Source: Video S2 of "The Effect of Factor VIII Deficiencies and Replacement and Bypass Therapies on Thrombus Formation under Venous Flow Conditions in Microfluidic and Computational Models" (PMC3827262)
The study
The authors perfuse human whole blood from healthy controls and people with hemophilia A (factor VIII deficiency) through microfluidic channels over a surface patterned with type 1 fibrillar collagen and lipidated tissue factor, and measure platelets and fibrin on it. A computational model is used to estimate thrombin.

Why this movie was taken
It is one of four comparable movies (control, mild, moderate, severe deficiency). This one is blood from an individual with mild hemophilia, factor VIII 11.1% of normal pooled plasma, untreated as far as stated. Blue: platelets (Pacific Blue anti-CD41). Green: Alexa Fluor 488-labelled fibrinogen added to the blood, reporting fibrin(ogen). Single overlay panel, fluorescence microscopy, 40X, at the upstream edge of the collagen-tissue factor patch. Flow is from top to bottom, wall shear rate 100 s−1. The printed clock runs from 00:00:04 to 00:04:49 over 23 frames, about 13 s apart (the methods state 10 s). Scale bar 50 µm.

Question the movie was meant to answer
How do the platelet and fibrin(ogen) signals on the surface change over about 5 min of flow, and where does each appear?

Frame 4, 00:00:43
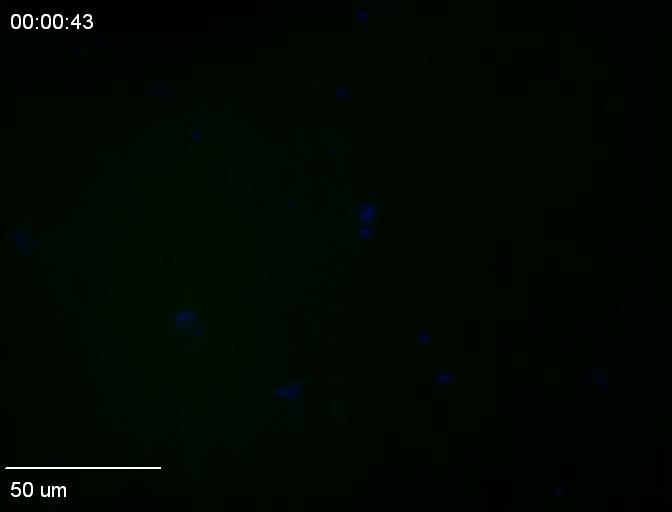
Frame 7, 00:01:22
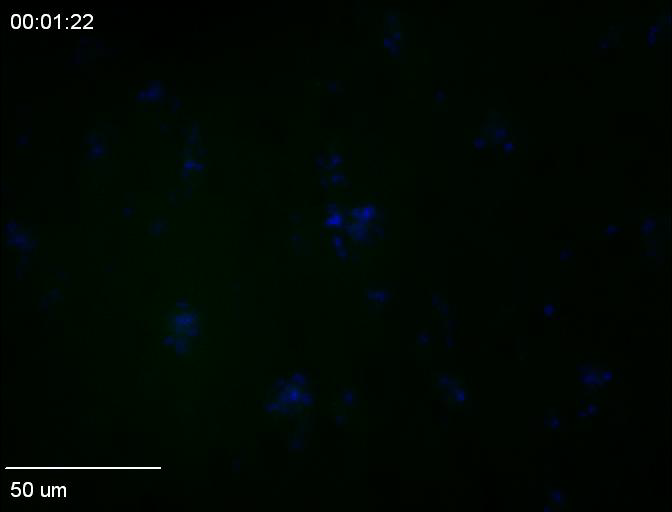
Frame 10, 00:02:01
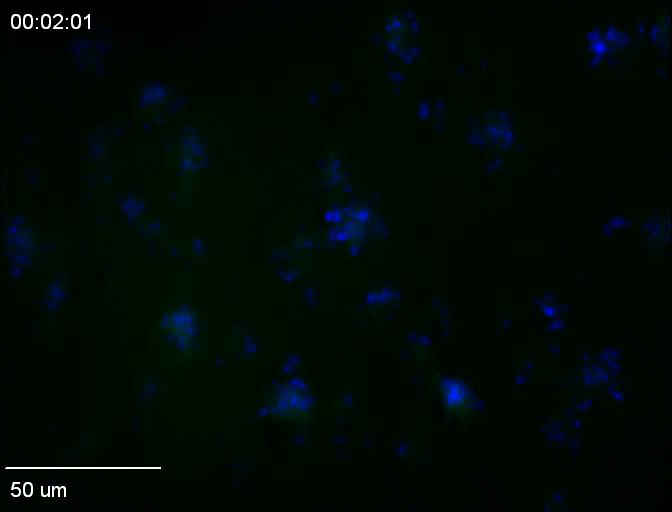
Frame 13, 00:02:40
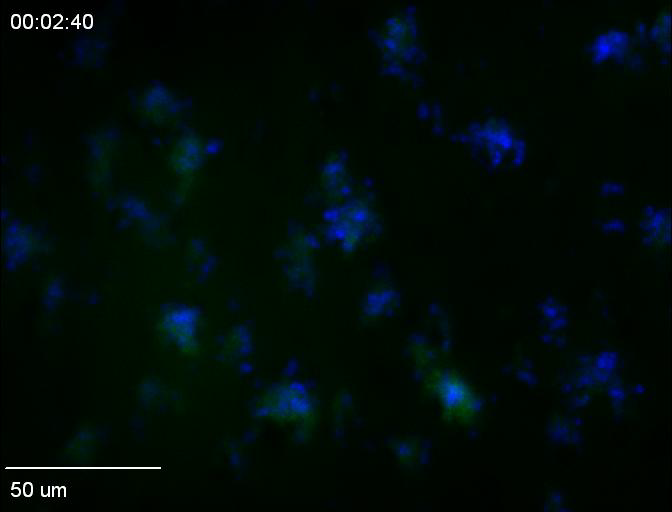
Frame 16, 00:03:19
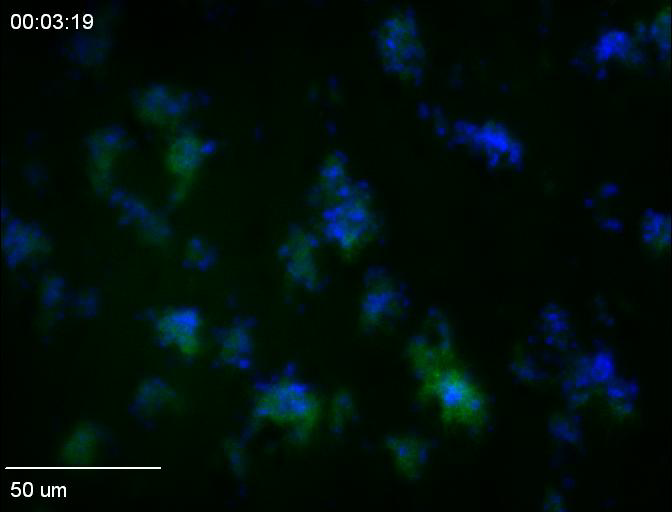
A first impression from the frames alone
The leading fibrin site shows extra-platelet fibrinogen before its platelets pack densely. Seen: a very faint fibrinogen streak crosses a nearly CD41-free gap at about 95-108 s, while this aggregate is still a dim, loose group. Its CD41 brightens sharply only at 121 s. The streak then becomes a patch and joins the strongest halo in the field. This site is neither the oldest nor the largest aggregate; the central pair and the lower aggregate beside it were established earlier. Known: thrombin strongly activates platelets and makes fibrin. Inference: thrombin may have appeared here early and driven the packing, so coagulation would lead platelets at this site, the reverse of the field-wide order. A local tissue factor deposit under the gap could do this. The streak is near the detection limit, so the order is suggestive only.

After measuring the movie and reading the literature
Fibrin haze appears before one clump brightens abruptly
In one movie of blood from a person with mild hemophilia, fibrin(ogen) haze and a faint streak appear at one loose platelet group 13 to 26 seconds before its platelet signal suddenly doubles, but platelets were already there, and about half of the largest sudden jumps in the same movie start with little fibrin, so the cause of the jump is untested.

The question was whether clotting led platelets at one small site. The deciding tests, a thrombin inhibitor or labelled tissue factor, cannot be run on these files, so cause stays untested; the rest is one site in one movie.

The streak is real by 108 s. Its contrast of 3.86 counts beats all 1,500 random strips on platelet-poor ground (maximum 1.99); at 95 s it only ties the highest (2.13). Its lower half is CD41-free within the limits of a lossy video; a dim platelet in the upper half cannot be excluded. The abrupt brightening is real too: core blue goes from 51 to 144 in one interval, the largest such rise in the movie.

Three parts of the description change. CD41-positive material was there from 17 s, so platelets came first. Green on the core is higher than in the gap at 95 s, so the gap does not lead. And the step is not packing: integrated blue doubles in boxes up to 90 pixels wide. The core did not sharpen, which argues weakly against refocusing. An arriving platelet cluster is the likeliest source, by inference.

Nor is the order special to this site. Fibrin onset precedes the largest platelet step in 15 of 23 aggregates here (12 of 23 at a stricter threshold), against 8 of 28 in the control, 2 of 18 in moderate and 2 of 32 in severe. This partly reflects when platelets arrive and how much fibrin forms.

Does early fibrin cause steps? Against: the green curve has no kink at the step; 21 of the 40 largest steps here, and 31 of 40 in the control, begin with green excess below 5; a control site kept blue at 15-17 while green rose to 141. For: 19 of the 40 here began with more green; green weakly predicts later platelet gain at frames 9-11 (partial rank correlation 0.29-0.40, site excluded), although it is 0.04-0.18 at frames 7-8 and 0.0-0.18 in the control. One of eight early fibrin sites in the control repeats the sequence.

I conclude (about 70%) that anchored platelets became an early fibrin focus and a bright cluster then arrived. Thrombin-driven capture remains possible (about 17%).

The paper reports platelets before fibrin and starbursts around aggregates; Fig. 1B appears to show this site at 5 min. Figs 2, 3, 4, 6 and 7 give whole-field, end-point, model or treated-sample data. Receptor blockade already shows thrombin promotes platelet growth on collagen-tissue factor (PMC8745329). What is left is a modest lead about site-level order, needing raw channels and many fields.

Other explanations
A. Thrombin made early at a local TF deposit drove activation and capture (first reader): about 17%. For: the order at this site; fibrin first in 12-15 of 23 aggregates here; partial rank correlation of green with later blue gain 0.29-0.40 at frames 9-11, site excluded and controlling for local and wider blue and position. Against: 0.04-0.18 at frames 7-8 in the same movie and 0.0-0.18 in the control; a control fibrin site stayed at B 15-17 while G rose to 141; no kink. The decisive tests (thrombin inhibitor, labelled TF, activation reporter) cannot be run on these files.
B. Focus or height change: about 7%. Core sharpness fell (0.071 to 0.047) rather than rose, and five other aggregates show no matching step at frame 10; near-saturation and blob size weaken this test.
C. A leukocyte or cell complex bringing CD41 and/or TF: about 4%. No label.
D. Codec artefact: about 2%. Streak beats the null at frame 9 and grows steadily. In the severe movie green changes by a median of 1.3 (95th percentile 5.8) where blue jumps by more than 80; that 95th percentile exceeds the faint streak, but gap blue did not jump.

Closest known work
Nearest opened: PMC3827262 (source): same assay and field; platelets first, fibrin around aggregates. Left as new: only the site-level order of fibrin against later platelet steps.
PMC8745329 (opened in passages): collagen/TF microspots; early PAR1+4 block lowered platelet adhesion, thrombus growth, contraction and fibrin, so thrombin's general role is known. Differs: 1000 s-1, 2 min imaging, no single-site order.
PMC2861630 (opened in passages): (pro)thrombin and fibrin(ogen) on thrombi at venous shear; fibrin(ogen) retains thrombin. TF co-perfused, not immobilised.
PMC5838801 (abstract only): GPVI-dimer binds fibrin and supports platelet adhesion, a possible capture route.
PMC13082137 (abstract only): simulated effect of aggregate packing and flow on fibrin onset, the opposite direction.

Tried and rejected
Noise or compression as the whole explanation of the streak (random-strip null, cross-talk check). Drift. Field-wide brightening at frame 10 (mean blue rises by 1.30, 1.21, 0.90). 'Packing' alone (integrated blue doubles in all boxes). Fibrin as necessary for sharp blue rises (counter-examples in all four movies). Fibrin as sufficient (control site at B 15-17). My own first claim that sharp steps 'rarely' need fibrin: narrowed, since only 21 of the top 40 steps in this movie begin with green <5. The site as an exception to the field-wide order: rejected, since 12-15 of 23 aggregates share it.

